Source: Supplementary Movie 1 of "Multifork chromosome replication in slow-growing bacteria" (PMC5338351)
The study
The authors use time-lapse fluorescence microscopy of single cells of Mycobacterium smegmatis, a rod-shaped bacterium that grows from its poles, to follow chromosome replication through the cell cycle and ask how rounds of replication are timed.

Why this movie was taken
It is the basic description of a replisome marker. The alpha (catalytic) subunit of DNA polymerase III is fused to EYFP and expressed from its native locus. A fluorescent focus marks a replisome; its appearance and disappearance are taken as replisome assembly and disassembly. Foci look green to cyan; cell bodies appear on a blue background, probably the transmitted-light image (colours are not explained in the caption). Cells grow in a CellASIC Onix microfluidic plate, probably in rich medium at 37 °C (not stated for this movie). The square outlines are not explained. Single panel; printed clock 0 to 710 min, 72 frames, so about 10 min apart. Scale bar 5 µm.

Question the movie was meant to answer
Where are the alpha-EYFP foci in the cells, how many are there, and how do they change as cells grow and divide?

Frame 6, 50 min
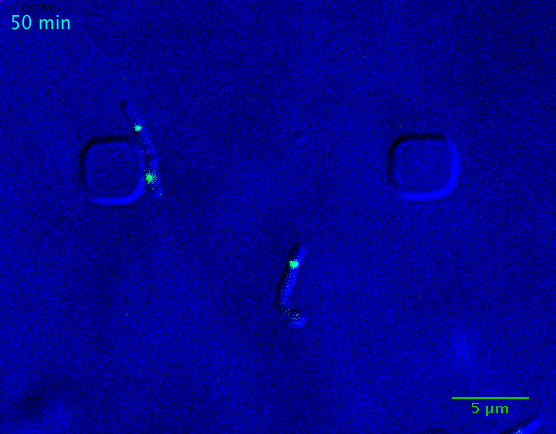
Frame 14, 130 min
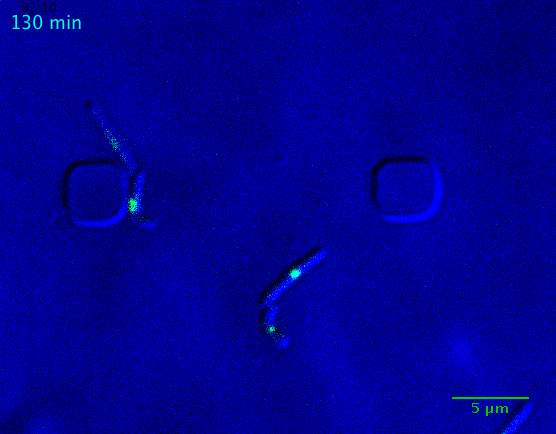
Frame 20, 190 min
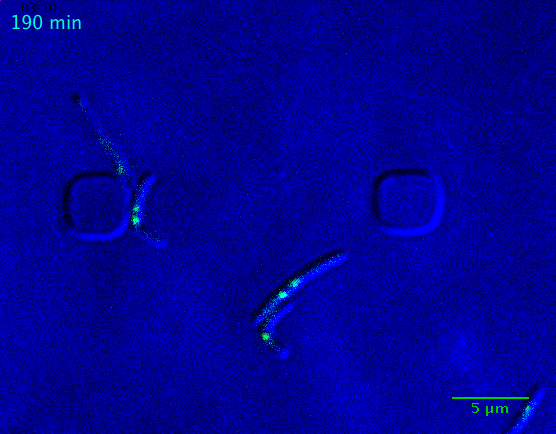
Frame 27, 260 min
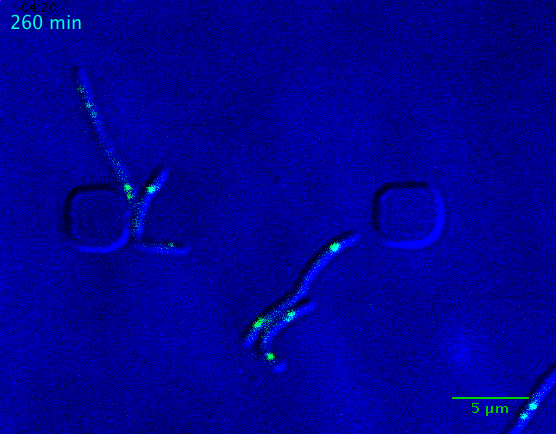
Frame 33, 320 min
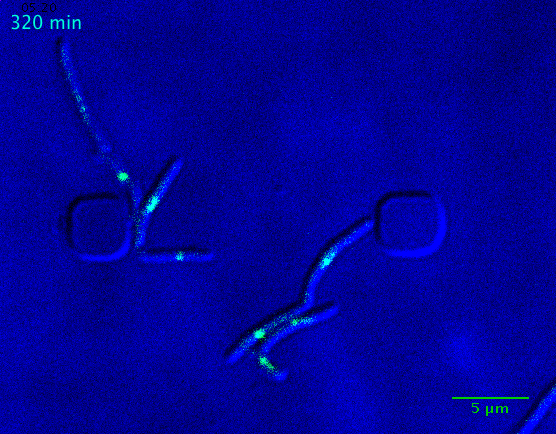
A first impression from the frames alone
Free alpha-EYFP looks depleted just after initiation and recovers later in the same round. Frames: soon after a focus forms (50-60, 220-240, 380 min) the surrounding cytoplasm is almost dark. Later in the same rounds (120-160, 300-340, 460-520 min) a focus coexists with clear dispersed signal. Inference: the young replisome may capture most of the polymerase in its compartment, with new synthesis or partial release refilling the free pool. If so, polymerase could be scarce at initiation, which would bear on why one daughter chromosome starts before the other and why gaps vary. The notes use dispersal only as a sign of termination and do not describe this change within a round.

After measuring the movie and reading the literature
Loose polymerase often drops when replication starts
In 5 of 7 measured starts of replication the loosely spread polymerase signal fell clearly as the spot formed, and in about half of the rounds followed it then crept up again, but the movie's display cut-off exaggerates the fall and nothing here shows that polymerase becomes scarce.

The decisive tests cannot be run on this file: the fraction of polymerase bound, the total per compartment, and the effect of changing polymerase supply. Green is cut to zero when dim and clipped when bright. What remains is timing and direction.

The fall is real but not universal. Dispersed signal drops clearly in 5 of 7 measured onsets, in two movies. In the central cell it goes from 2.68 to 0.56 positive pixels per pixel length in the frame the spot appears. In the left cell the upper half falls at 30 min while the lower half stays full until its own spot forms at 50 min, which a frame-wide display or exposure change cannot do. The two remaining onsets are examples from the finding's own lineage: at 380 min the signal falls for one frame and recovers, and at 400 min it hardly falls. Neither is almost dark.

The size is exaggerated. For the central cell, undoing the cut-off leaves 24-62% of the earlier fluorescence, depending on the noise model, and autofluorescence is not subtracted.

The later rise is weaker. It is significant in 3 of 6 rounds that began low: the central cell, its outer daughter (about a third) and one Movie 2 round. It is not significant in both halves of the left cell and in the lower daughter. The Movie 2 cell was dark at the end of its preceding round, directly against a general late recovery. The central cell's largest rise comes as its spot dims. Dispersed signal also rises across the colony over the movie.

The likely account is recruitment to the new replisome, with the later rise, where it occurs, perhaps reflecting more polymerase in a longer cell while the bound number stays bounded. Neither cause was tested. Scarcity is not supported: one daughter starts with abundant free signal, and in the left cell the fuller half starts later.

Independent emptying of two halves of one mother has one pair for it and one against (380 min), and no septum marker, so I hold it at 12%.

The source paper scores foci only as present or absent and does not discuss dispersed signal; Fig. 3, on size and growth by its caption, was not opened. The nearest known result is the E. coli sliding clamp, whose bound fraction exceeds half soon after initiation and then declines as total rises (PMC4284645). Fast exchange of this polymerase with the cytoplasm is known in M. smegmatis (PMC11237743). What is left is a modest new example, seen in five cells or lineages.

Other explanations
(a) Display cut-off. For: it shrinks the real fall from about 5-fold to 1.6-4-fold in A. Against as whole cause: in the left cell, in the same frames, one half is dark (0.36-0.73) and the other stays at 3.8-4.0. About 10% as sole cause of the fall, about 30% for the rise.
(b) Local focus change or tilt. Relief sharpness is steady for the whole field, which does not exclude tilt of one cell. For: A's focus dims as free signal rises; the left upper cell is faint and flickers. About 10% for the fall, 20% for the rise.
(c) Replisome splitting, dimming or brief disassembly within a round. For: A frames 16-17, split foci at frames 20-21 and 31-33. Against: some rise is already seen at 90-140 min with a bright focus. Contributor, about 30%.
(d) Movie-wide increase or crowding. For: median dispersed density goes 0.084 at 0 min, about 0.07 at 60-150 min, 0.17 at 690 min, with overlap adding to it. Against: does not explain falls at onset. Contributor, about 40%.
(e) Scarcity sets stagger and gaps. Against: the upper daughter starts at 400 min with abundant free signal, and in the left cell the half with MORE free signal (about 4.0 vs 1.35) starts LATER. About 5%.

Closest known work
PMC4284645 (opened), nearest: E. coli YPet-beta clamp. Diffuse before initiation, >50% bound shortly after, then a 'steady decline in the fraction' bound from about 10 min because total number increases. Same pattern and same proposed cause; differs in protein (clamp), species and calibrated counts.
PMC11237743 (opened): M. smegmatis DnaE1-mScarlet, the same polymerase; foci appear and disappear through the cycle and exchange fast with the cytoplasmic pool. The passages read do not follow the free pool through a round.
PMC5403216 (opened): E. coli Pol III exchanges with a diffusing pool in seconds; free Pol III is in excess.
PMC5419744 and PMC5305214: abstracts only. The authors' earlier replisome paper (ref 17) was not found, so it may already show this.
Left as new: only a semi-quantitative view of the M. smegmatis polymerase pool falling at onset and sometimes rising later.

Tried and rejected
Automatic midline strayed off the cell in frames 2-5; replaced by key-framed axes. Latent-Gaussian fits were unstable at low signal; only the probit and shot-noise bracket is used. The focus detector missed visible faint foci in the left upper cell in frames 7, 8, 11 and others, so those values (1.1-1.8) include focus light and were left out of its trend. Lower-daughter values (0.7-5.3) rest on 10-27 columns and neighbours intrude. The two axis traces of the upper daughter differ at frame 39 (2.14 vs 1.55), which shows the measurement error. Movie 2 frame 15 (1.32) contains a second patch and was left out. P values from short autocorrelated series are descriptive. Global exposure change and dithering were rejected. Earlier wording that compartment specificity is established was withdrawn: 1 pair for, 1 against.

